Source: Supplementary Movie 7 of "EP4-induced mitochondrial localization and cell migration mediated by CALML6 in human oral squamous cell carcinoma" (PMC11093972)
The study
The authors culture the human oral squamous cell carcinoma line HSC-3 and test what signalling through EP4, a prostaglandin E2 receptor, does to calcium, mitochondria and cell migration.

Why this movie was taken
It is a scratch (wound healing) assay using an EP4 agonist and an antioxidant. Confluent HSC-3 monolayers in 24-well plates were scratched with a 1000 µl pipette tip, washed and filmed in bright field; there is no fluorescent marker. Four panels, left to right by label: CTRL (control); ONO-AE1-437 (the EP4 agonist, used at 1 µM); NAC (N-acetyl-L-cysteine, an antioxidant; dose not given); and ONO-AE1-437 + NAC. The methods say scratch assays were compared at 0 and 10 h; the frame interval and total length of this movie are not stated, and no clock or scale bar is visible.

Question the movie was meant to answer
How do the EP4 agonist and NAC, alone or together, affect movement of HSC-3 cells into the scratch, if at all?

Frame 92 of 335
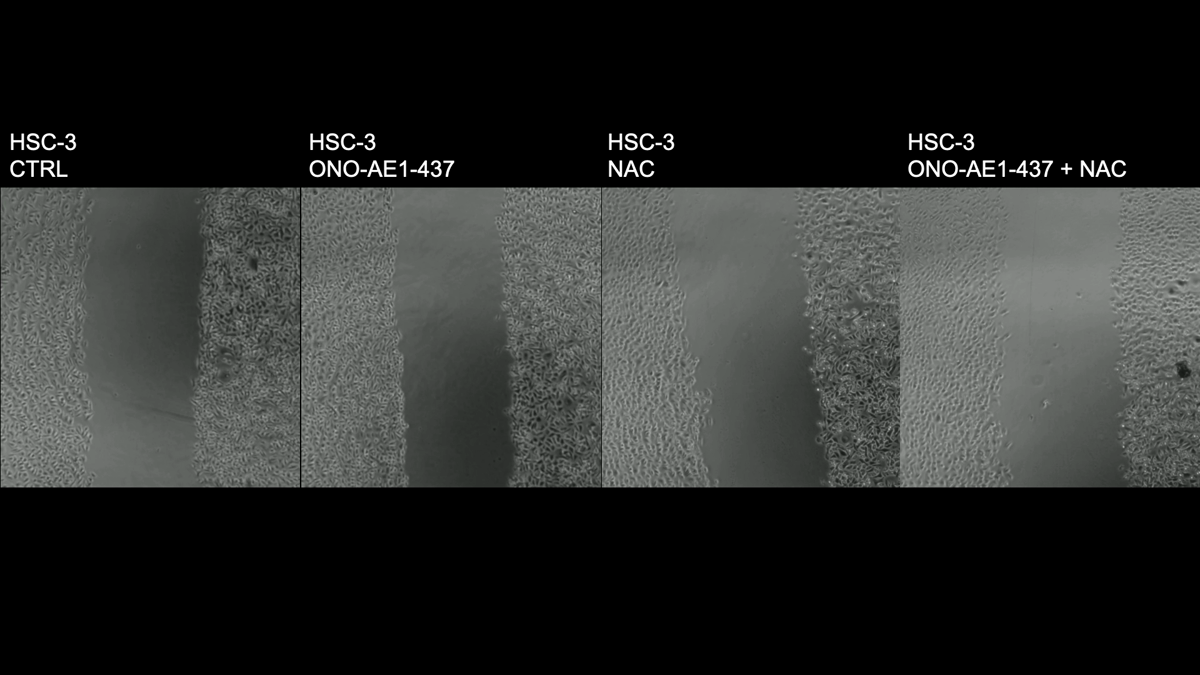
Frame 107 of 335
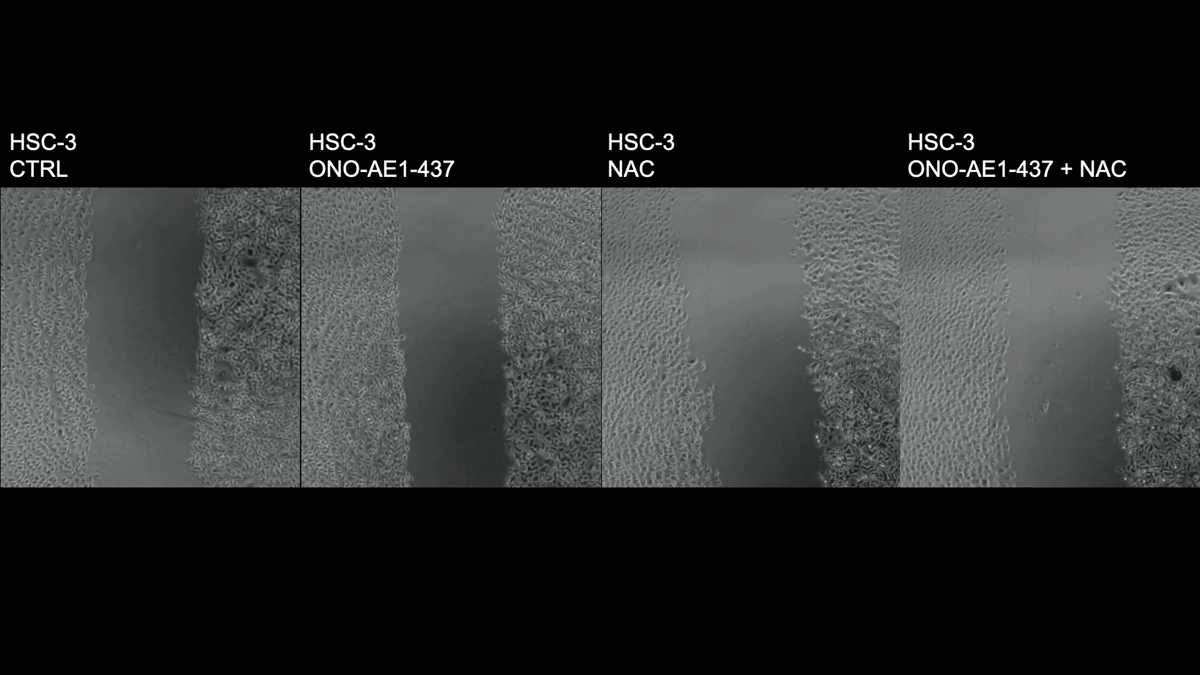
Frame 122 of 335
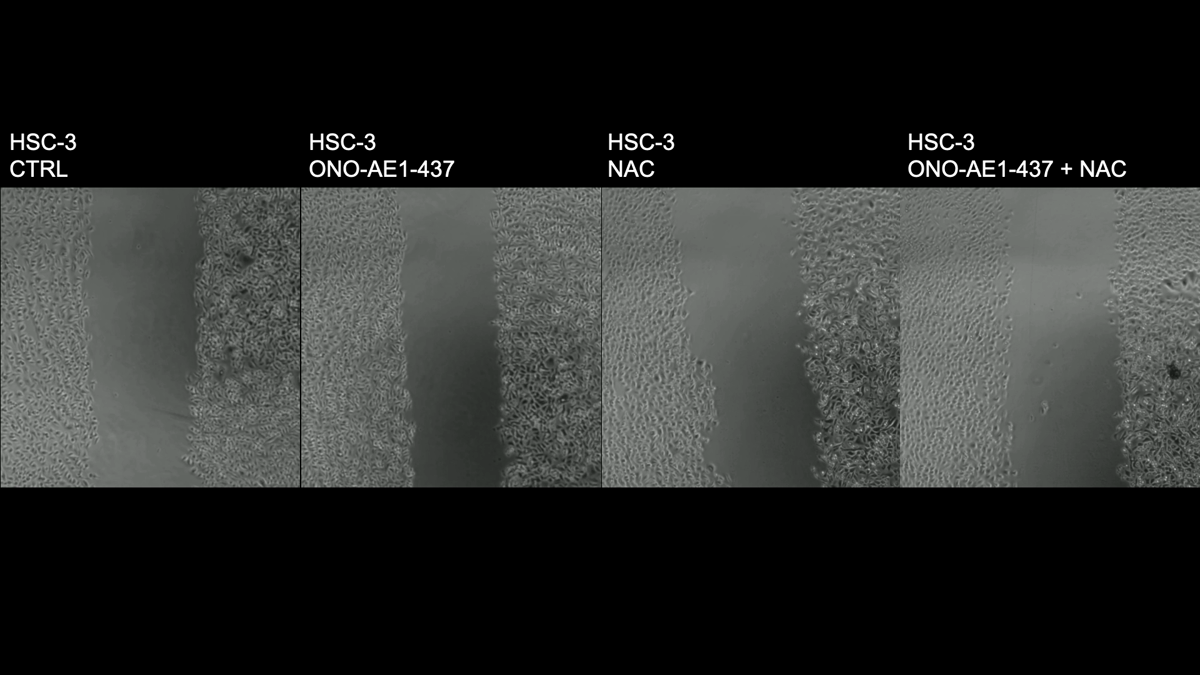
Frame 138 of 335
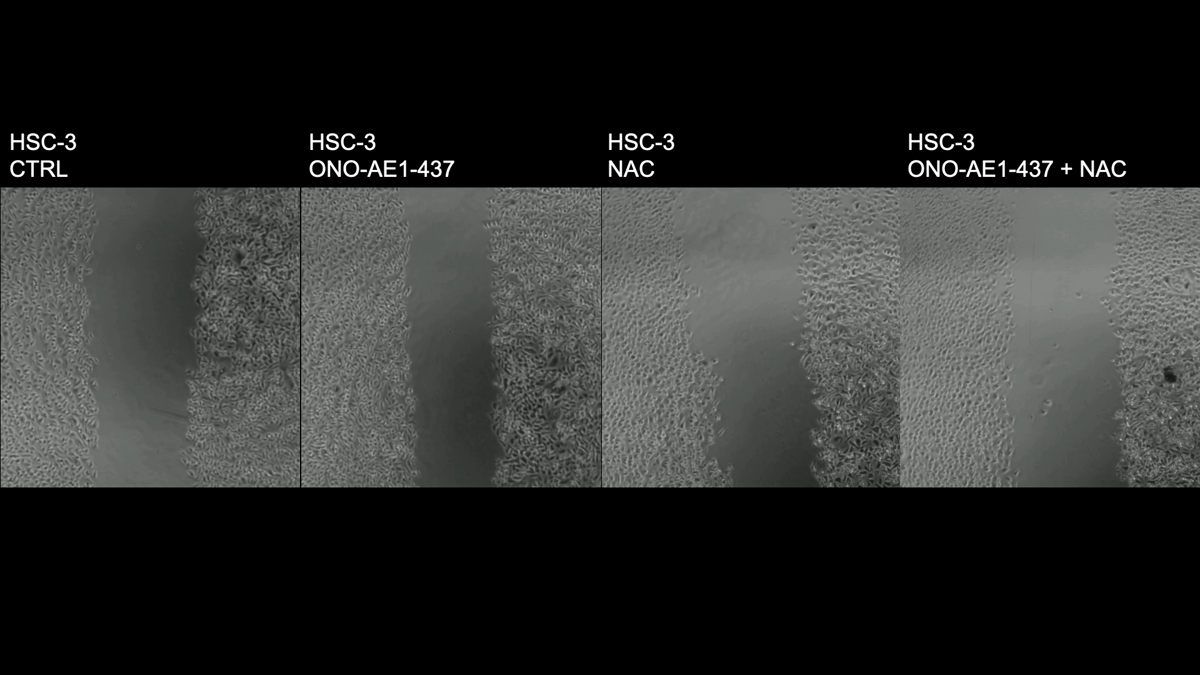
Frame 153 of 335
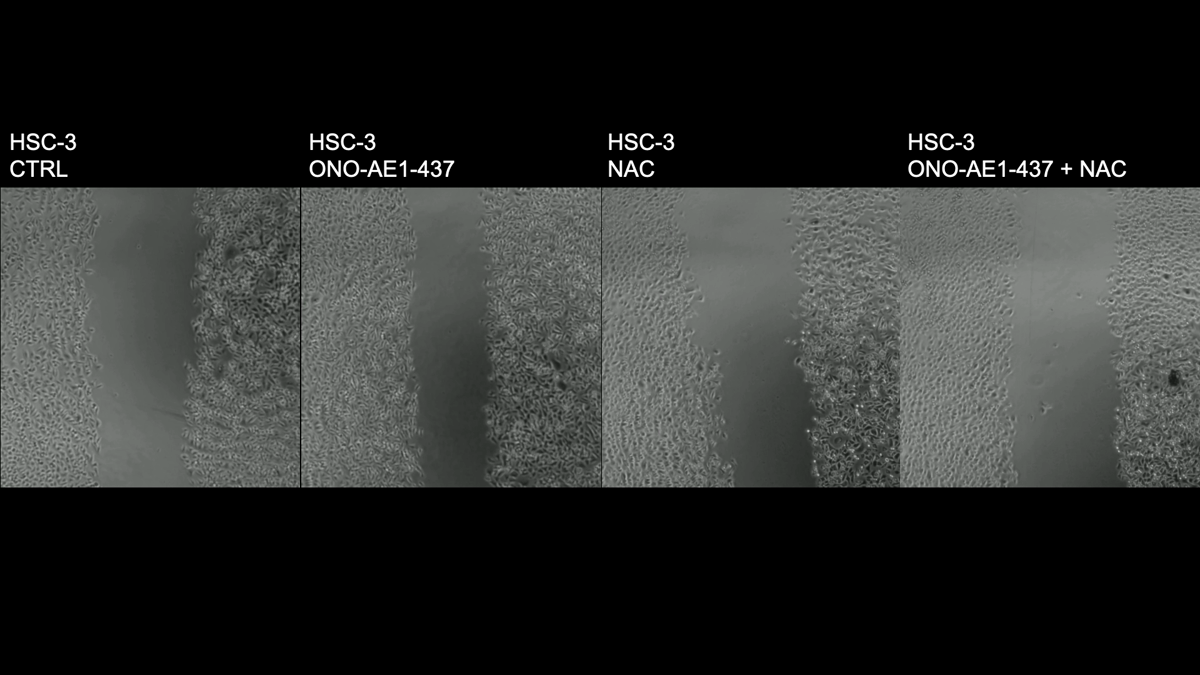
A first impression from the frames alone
One stretch of the control front stays almost pinned for most of the movie while groups on both sides advance. Seen: the edge at this notch lies at nearly the same place from about frame 86 to frame 284, slips back slightly by frame 259, and gains only modestly by the end. Groups on either side move out by one to several cell widths, so the notch deepens. The notes mention the local retreat but not the long stall. Inference: neighbouring groups may draw cells sideways, a contractile arc may hold the valley, or the scraped surface there may adhere poorly. The stall makes up much of control's remaining gap, so it affects how large the agonist effect looks.

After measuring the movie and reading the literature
One part of the wound edge lags behind
In one untreated oral cancer cell sheet, one short stretch of the left wound edge crept forward at roughly a third of the typical speed of that edge for over half the film, leaving a dent that accounts for only a small part of the gap still open.

What could not be tested comes first: the file has no actin, force or cell tracks, and flow measurement failed on its widely spaced images. The cause of the stall is therefore inferred.

When a cell sheet is scratched, its edge rarely advances as a straight line. The first reader saw one stretch of the untreated left edge stay nearly still while groups above and below moved on, and argued that this makes up much of the control's open gap.

The stall is real, on 1 of 8 fronts in this film. The file is a slideshow of 22 distinct images, and a fixed speck shows no drift from t2 to t18. Between t5 (frame 91) and t18 (frame 288) the notch gained 12 pixels, about one and a half cells, while the stretch above gained 36, the stretch below about 42 and the facing edge 21.5. This holds across tracing thresholds and is plain in enlarged views. It is a creep rather than a perfect hold, and the reported slip backwards is barely above tracing error. Against a strong reading, the wider hollow moved 23 pixels, as fast as the right margin; only about three cell widths of edge were truly slow, and fast flanks make much of the depth.

The second claim fails. If the notch had kept up with its front, the final gap would shrink by 6 to 13 percent, or 22 percent on a generous definition, and closure would rise from 85 to 86-88 percent. At t10 the effect is below 3 percent of the gap, with the control 30 percent closed and the agonist panel 50 percent. Supplementary Fig. 15 shows this same well, and its 10 h outlines match t10, where the dent is a shallow bow. One image is then about an hour (inferred). About a third of the lag exists by then, too little to change the agonist comparison appreciably.

The likeliest cause is ordinary unevenness between advancing groups: the edge was straight and moving until t5, and a lone protruding cell in the notch disappeared. Leader spacing and withdrawn protrusions are known in other epithelia (PMC6110746). A contractile arc is less likely, since the edge is ragged and inwardly curved stretches elsewhere move faster (PMC4510701). A bad patch of plastic remains possible, though cells later crossed it at normal speed.

Two fronts in other movies may lag similarly, but their traces are imperfect and drift was not checked. This is a genuine but ordinary irregularity of one scratch front in one well.

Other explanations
(1) Patch of poorly adhesive or damaged plastic: about 17%. For: the lowest point stays at rows 92-102 from t8 to t20. Against: no visible mark, and cells cross at normal speed after t18. Untested.
(2) Local difference in cell density, division or death: about 12%. Not measurable at about 8 px per cell.
(3) Contractile arc holding the valley: about 8%. Against: the edge there is ragged with single cells protruding, and in PMC4510701 inwardly curved stretches carry more actomyosin and move FASTER. Not excluded without F-actin staining.
(4) Tracing, light or drift artefact: about 3%. Against: zero drift t2-t18, stable across thresholds, visible by eye.
Sideways loss of cells to neighbouring groups is a version of the best explanation: block-matching recovered a synthetic shift but gave correlations near 0.2 on real intervals, so it cannot be tested here. The first reader's refutation test (different cells moving through the notch) is likewise undecided.

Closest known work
Nearest: PMC6110746 (opened, passages read). Leaders appear at intervals along epithelial wound margins, set by the distance over which forces act; a stretch-induced protrusion is withdrawn after about 60 min, probably pulled by existing leaders. Same: groups ahead, slower stretches between, a protrusion lost. Different: MDCK/HaCaT, forces measured, and no long hold of one valley in the passages read. Left as new: only that one valley in one HSC-3 sheet was held for about 13 intervals (about 13 h, inferred).

PMC4510701 (opened, passages read): edge curvature sets local speed, but inwardly curved stretches move faster and prominent protruding stretches halt. Same: local halts. Different: opposite sign to this notch.

Search results only, not opened: PMC6304124 (fingering model), PMC10464081 and PMC10514857 (scratch variability), PMC4208362 (leading-edge tracking). The HSC-3 leader search gave nothing on front shape.

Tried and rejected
First edge tracer ran to the panel borders, replaced in a check. Block-matching recovered an artificial shift but failed on real intervals (correlation about 0.2), so nothing is claimed on cell flow or whether the same cells occupy the notch. The front ranking in a check includes bad traces in the other movies (debris, banded light); very low or negative ratios were not counted after looking at overlays, and no rate across the 36 other fronts is claimed. A first decode of the other movies ran out of memory, redone in a check. No scale bar, so pixels only. My earlier wording that uneven fronts recur clearly in two other movies was too strong and is withdrawn.

